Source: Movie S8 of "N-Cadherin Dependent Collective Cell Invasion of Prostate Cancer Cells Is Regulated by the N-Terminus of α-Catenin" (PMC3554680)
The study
The authors embed human prostate cancer cells (PC3 line, from a bone metastasis) in Matrigel, a soft 3D extracellular matrix gel, film them, and test how cell-cell adhesion proteins, the cadherins and their partner α-catenin, affect cell shape and migration.

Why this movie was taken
PC3 cells lack α-catenin, an actin-binding protein of the cadherin complex, because of a homozygous gene deletion. Here the cells stably express introduced α-catenin (GFP-tagged in the paper's experiments). The movie is a single greyscale transmitted-light view with relief-like shading; no fluorescence channel is shown, so GFP cannot be read from it. By the methods, cells were filmed after two to three days in Matrigel, every 10 min. The printed clock (hour:min) runs from 00:00 to 07:00 over 43 frames. Scale bar 20 µm. Cells lie at different depths, so some are out of focus. No untreated control is shown in this file.

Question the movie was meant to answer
What shape do α-catenin-expressing PC3 cells have in 3D Matrigel, how do they relate to their neighbours, and how much, if at all, do they move over several hours?

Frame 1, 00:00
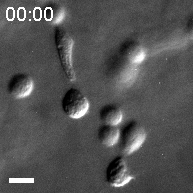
These PC3 cells sit in Matrigel, a laminin- and collagen IV-rich gel that holds them on all sides, so each cell's shape reflects a balance between its actomyosin cortex, its grip on the matrix and its adhesion to neighbours. At a working cadherin junction, known from other epithelia, the cadherin tail binds β-catenin, which binds α-catenin, and α-catenin couples the complex to actin, so contacts can strengthen and bear tension. PC3 cells lack that last link; here it has been put back, and the movie asks whether such cells round up, cohere or migrate.

At the start the population is mixed. Several cells are compact spheres about 20 µm across with smooth outlines, suggesting cortical tension outweighs protrusion. One is a tapered spindle about 40 µm long, a polarised form compatible with migration, and a deeper, defocused cell seems to have a long process. Two small round cells touch, with an ovoid cell beside them and another just beyond that bears a short pointed protrusion. The touching pair keep rounded outlines with a notch between them, so they have not flattened into one broad contact; they could be recent daughters or cells that met. One frame cannot show whether they adhere, or whether any cell is moving.

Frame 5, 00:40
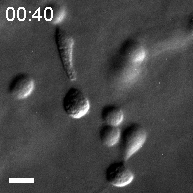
Two neighbouring cells change shape while the rest hold still. The cell that bore the short pointed protrusion draws it in over the first 20 to 30 minutes and becomes a smooth, compact oval, probably because its actin-based protrusion collapses and cortical actomyosin tension takes over; rounding before mitosis would look similar at this stage. As its near edge pulls back about 4 µm, the adjacent ovoid cell becomes a teardrop, its narrow end lengthening by a similar distance and staying at or close to the rounding cell.

That coordination fits an adhesive contact that transmits the rounding cell's pull, which the restored α-catenin link to actin could support. The teardrop cell could equally be extending its own protrusion, or the two could merely overlap in depth.

The touching pair keep their notch, neither spreading together nor separating. The spindle keeps its length and place, so its polarised shape has not yet translated into migration.

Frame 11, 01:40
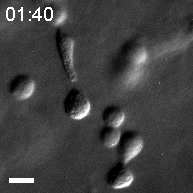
The teardrop cell now draws its body toward its narrow end. Mostly after about 01:00, its broad rear advances roughly 5 to 6 µm beyond the slight shift shared by all cells, while its tip creeps only 2 to 3 µm further onto the neighbour below, so the cell becomes shorter and plumper. Actomyosin contraction against a tip that holds better than the rear would do this. The neighbour, smooth and oval before, now tapers to a point at that same spot, which strengthens the case for an adhesive contact under tension and weakens the earlier idea of mitotic rounding. α-Catenin could be carrying that load, but a tip gripping the matrix would look similar, and the junction itself is not resolved.

The shortening also brings the teardrop cell against the lower cell of the round pair, at least in projection. That pair keeps its notch, and the isolated sphere and the spindle hold their shape and place. So far, movement is local pulling between neighbours rather than sustained migration.

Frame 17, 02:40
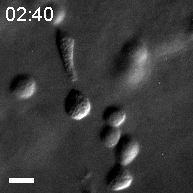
The teardrop cell keeps moving its body toward the neighbour below, and its narrow end fills out until the cell is a plump oval. Over the hour its trailing edge and body advance about 4 to 5 µm while most other cells hold still, so this is real movement rather than drift. Rear contraction pushing cytoplasm into an anchored front would explain both changes, since the front gains only 2 to 3 µm. The neighbour shifts about 1 µm the same way and the two stay together, at least in projection. Their meeting zone looks broader, as a growing cadherin contact might, though the matrix could equally be holding the front.

The teardrop cell slides past the lower cell of the round pair without dragging it, so any adhesion there is probably weak. That cell's near side looks flatter, as if pressed, though overlapping shadow would look similar. The pair stays notched, and the spindle and isolated sphere stay put.

The deep cell's two lobes draw closer and its process fades near the body, perhaps from retraction, though defocus prevents a firm reading. A faint structure, perhaps a cell or protrusion, comes into view beside the lowest cell.

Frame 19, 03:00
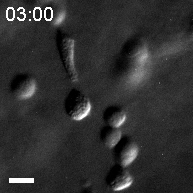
The former teardrop cell keeps creeping toward the lowest cell, but now barely changes shape. Over these 20 minutes its plump body shifts about 1 µm down and inward beneath the lower cell of the round pair, beyond the slight displacement shared by the other cells. That is close to the previous hour's pace, so its actomyosin machinery probably still pulls the body forward rather than pausing once it had shortened.

The lowest cell stays nearly in place and the two remain together, as expected if an adhesive contact or the surrounding matrix anchors the front. A single optical plane cannot tell which. The pair above keeps its notch, although the creeping cell lies against it in projection, so there is still no sign that the four cells are compacting into a cluster. The spindle and isolated sphere hold their shapes.

The faint structure beside the lowest cell brightens at 02:50, then fades as it shifts about 5 µm away from the group, faster than any cell in focus here. It may be a small protrusion or a cell passing through the focal plane, and it should not be counted as an arriving neighbour.

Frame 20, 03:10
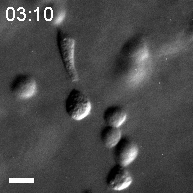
The cells essentially hold their shapes and places over these ten minutes. The creeping cell stays a plump oval against the lowest cell, with no advance that stands out from the shift of under 1 µm shared by its neighbours. At its earlier pace it would have moved only about half a micrometre, so this interval cannot distinguish a pause from continued slow creep. The two cells neither separate nor visibly broaden their meeting zone, which fits a stable contact, though matrix anchorage would also hold them there.

The round pair keeps its notch, so cortical tension in each cell probably still outweighs any adhesion that would flatten them together. The spindle remains elongated without travelling, showing again that a polarised shape alone does not produce migration here. Cell outlines and surface texture look slightly different because the whole field is brighter, so this should not be read as cortical remodelling.

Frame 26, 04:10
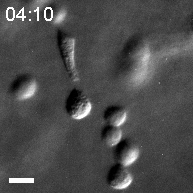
The former teardrop cell gains its last micrometre and then stalls against the lowest cell. Beyond the shift of under 1 µm shared by its neighbours, its trailing side advances about 1 µm by 03:30, then holds its place for the next 40 minutes, compared with 4 to 5 µm in an earlier hour, and it stays a plump oval. Its rear probably has little slack left to contract, and the lowest cell and surrounding gel resist further advance. The lower cell of the round pair, still beside it, shifts 1 to 1.5 µm toward its own partner instead of following the creeping cell, which again argues against strong adhesion there.

The lowest cell keeps its place and its contact, but gradually becomes smoother and rounder, perhaps as cortical tension evens out its surface; a small change in its depth could look similar.

The deep cell's process now reaches its body clearly, so the retraction suggested earlier looks unlikely. Its lobes blend further, but defocus hides whether it is changing shape. The pair keeps its notch, and the spindle and isolated sphere stay put, so cells remain loosely associated, without compaction or sustained migration.

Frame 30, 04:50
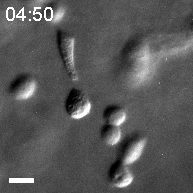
The former teardrop cell reverses its polarity: after stalling against the lowest cell, it grows a pointed end on the far side. The tip sharpens by about 04:20 and extends faster with each frame, gaining roughly 9 µm by 04:50, while the body narrows from a plump oval to a spindle. New actin assembly at that end, with cortical tension squeezing the sides, would probably do this. Slimming also opens a gap from the round pair, which stays notched and is not dragged, again suggesting little adhesion there.

The other end stays at the lowest cell, which draws up about 1 µm toward it beyond the shared drift, tapers at the meeting point and gains a fold or indentation by 04:50. This looks like a contact loaded by the stretching neighbour, as restored α-catenin could allow, although the lowest cell's own contraction, strain passed through the gel, or overlap in depth could look similar. The long-standing spindle and the isolated sphere do not change.

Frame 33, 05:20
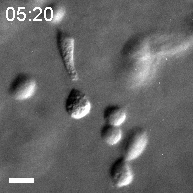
The former teardrop cell now moves its body away from the lowest cell, following the end it has just built. The pointed tip advances about 4 µm, nearly all by 05:00, then stalls and blunts. The body fills in behind it, and the end at the lowest cell is drawn along by about 2 to 3 µm. Protrusion, grip on the gel and rear contraction would together produce this stepwise advance, although the grip and the contraction cannot be seen.

The two cells stay joined, at least in projection, through a narrow point. The lowest cell stretches about 2 µm toward its retreating neighbour while its far end barely moves, and its indentation becomes fainter without disappearing. The stretch strengthens the case for a contact that bears tension, as α-catenin's actin link could allow, though a pull passed through the matrix remains possible.

The round pair is not dragged, and the spindle and isolated sphere stay put. The deep cell's process looks crisper and broader where it joins the body, possibly only from a change in focus.

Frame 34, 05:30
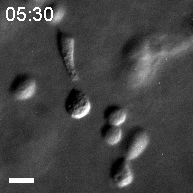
The former teardrop cell largely pauses after its advance, and its leading end stays blunt, so actin-driven protrusion there has probably stalled against the gel. The body shifts sideways and away from the lowest cell by about 1 µm at most, little more than the displacement shared by the other cells, so this interval cannot separate a real halt from slow continued creep.

Its narrow rear still meets the lowest cell's tapered top, at least in projection. Neither cell springs back to a round shape, as might be expected if a loaded attachment had let go. A contact still bearing tension, as α-catenin could support, would hold this shape, but so could grip on the matrix. The lowest cell's indentation looks more distinct again, though the whole field is darker, so its cortex may not have changed.

The round pair keeps its notch, and the spindle and isolated sphere stay put, so there is still no compaction.

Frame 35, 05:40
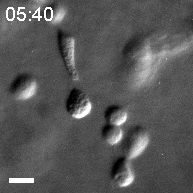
The former teardrop cell stays paused and still tethered to the lowest cell. Over these ten minutes both move less than 1 µm, in step with the round pair and the large rounded cell above them, so this is shared drift rather than migration. Its leading end stays blunt, with no new tip. Its narrow rear still meets the lowest cell's tapered top, and neither cell rounds up. A second interval without recoil fits a lasting attachment, possibly a cadherin contact that α-catenin links to actin, but gel that has yielded around the cells could also hold these shapes without much tension.

The lowest cell's indentation remains visible although the field is brighter again, so it is probably a real structure and not only a lighting effect. Its shading runs opposite to that of the domed cell, as expected for a pit in the surface, but a vacuole inside the cell could look the same. The round pair keeps its notch and the spindle does not travel. The deep cell's process looks more sharply streaked, most likely from a focus change.

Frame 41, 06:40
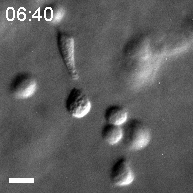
The former teardrop cell lets go of the lowest cell, at least in projection, and rounds up. Its narrow rear still reaches the neighbour at 05:50, thins and withdraws from about 06:00, and leaves a clear gap by 06:20, having retracted about 7 µm by 06:40. The opposite end shifts a few micrometres further away, so this is rear release and body movement as well as rounding. Actomyosin contraction probably overcame the last attachment, though blur could hide a thin tether or movement in depth.

The lowest cell loses the ridge leading to its neighbour and its visible fold, yet its top stays pointed and barely recoils. The earlier idea of a lasting, load-bearing contact is therefore weakened: restored α-catenin does not guarantee permanent attachment, and the gel or the cell's own cortex must help hold that taper.

The departing cell now lies against the round pair in projection without deforming it. The pair stays notched, and the spindle and isolated sphere remain in place.

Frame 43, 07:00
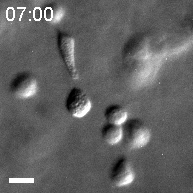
The system has settled after the release. The former teardrop cell stays compact beside the round pair, and its gap from the lowest cell neither closes nor clearly widens over these 20 minutes. A short, blunt corner still faces the old contact, but neither cell sends a new protrusion across. The lowest cell keeps its pointed top about 40 minutes after the gap appeared, so its own cortex or the surrounding gel, rather than a continuing pull, probably maintains that taper, unless a thin tether is hidden by blur.

The pair stays notched, and the spindle and isolated sphere stay put. Over seven hours, most of these α-catenin-expressing cells remained rounded and nearly stationary. One cell crept toward a neighbour, reversed and detached, a local excursion rather than sustained migration. Cells remained loosely associated without compacting; without an untreated control, this movie cannot show how much of that behaviour α-catenin causes.

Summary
A PC3 cell's shape in Matrigel reflects its cortical actomyosin tension, its grip on the gel and its adhesion to neighbours. Restored α-catenin should let cadherin contacts carry actin-based tension. Most cells here stayed compact and nearly stationary for seven hours, while one spindle stayed about 40 µm long without travelling.

The main activity was in two neighbours. By 00:40 the lowest cell withdrew a protrusion, and the ovoid cell beside it became a teardrop. Its body crept toward the lowest cell, quickest between about 01:00 and 02:10, and stalled by about 03:30. From about 04:20 it reversed, building a pointed opposite end that stretched it by 04:50. It moved away until about 05:00, then stalled, still joined to the lowest cell by a narrow point, at least in projection. From 06:00 that rear thinned and retracted, leaving a gap by 06:20, and the cell rounded up. Contraction of an anchored cell, then protrusion and rear release, probably explains this cycle, but neither actomyosin nor junctions were imaged. A deeper, defocused cell also changed: its two lobes merged and its long process broadened at the base, though focus may explain part of this.

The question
The movie answers this partly. Shape and movement are fairly clear: most in-focus cells are round or oval, one is a persistent spindle, and nearly all shift only 1 to 3 µm, much of it shared drift (compare 00:00 with 07:00). The exception moved about 13 to 15 µm each way and ended within a few micrometres of its start (00:00, 03:30, 07:00).

Relations between neighbours are less clear. The round pair stays together but notched throughout, and no cluster compacts. The active pair looks tethered at 05:30 and is separated at 07:00. One optical plane cannot prove adhesion.

The study's companion films give a rough comparison. Parental PC3 cells in Matrigel (Movie S2) form a stretched chain whose leading tip advances more than 50 µm in about four hours, and the PC3n clone (Movie S5) is also elongated; the PC3e clone (Movie S4) forms one compact mass. The cells here match neither the migrating chains nor the compact mass. That fits α-catenin restraining elongation and migration, but each film is one chosen field and none is a vector-only control, so the cause is not shown.

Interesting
First, the active cell returned almost along its own track. It may have reused space it had opened in the gel, or the strained gel may have helped pull it back. The return is clear; the cause is a guess. Tracking embedded beads in 3D, with myosin or metalloprotease inhibition, would separate these.

Second, the round pair kept its notch for seven hours, suggesting cortical tension outweighs adhesion even with α-catenin supplied. In two other α-catenin-deficient lines, MDA-MB-468 and H820, restoring α-catenin made scattered cells cluster compactly [PMC4648412], so loose association here is unexpected. The shape is clear, but expression in these two cells is unknown. Imaging α-catenin, E-cadherin and actin, and measuring contact angles before and after myosin inhibition, would test this.

Third, the lowest cell kept its pointed top about 40 minutes after the gap appeared. A stiff cortex, deformed gel or a hidden tether could hold it. The large rounded cell likewise kept a taper facing the spindle's tip for seven hours, across a gap of about 5 µm, so a taper does not need a visible contact. I am moderately sure of the shape, less sure that contact was lost. Membrane-labelled confocal stacks would reveal a tether, and laser cutting would test for residual tension.

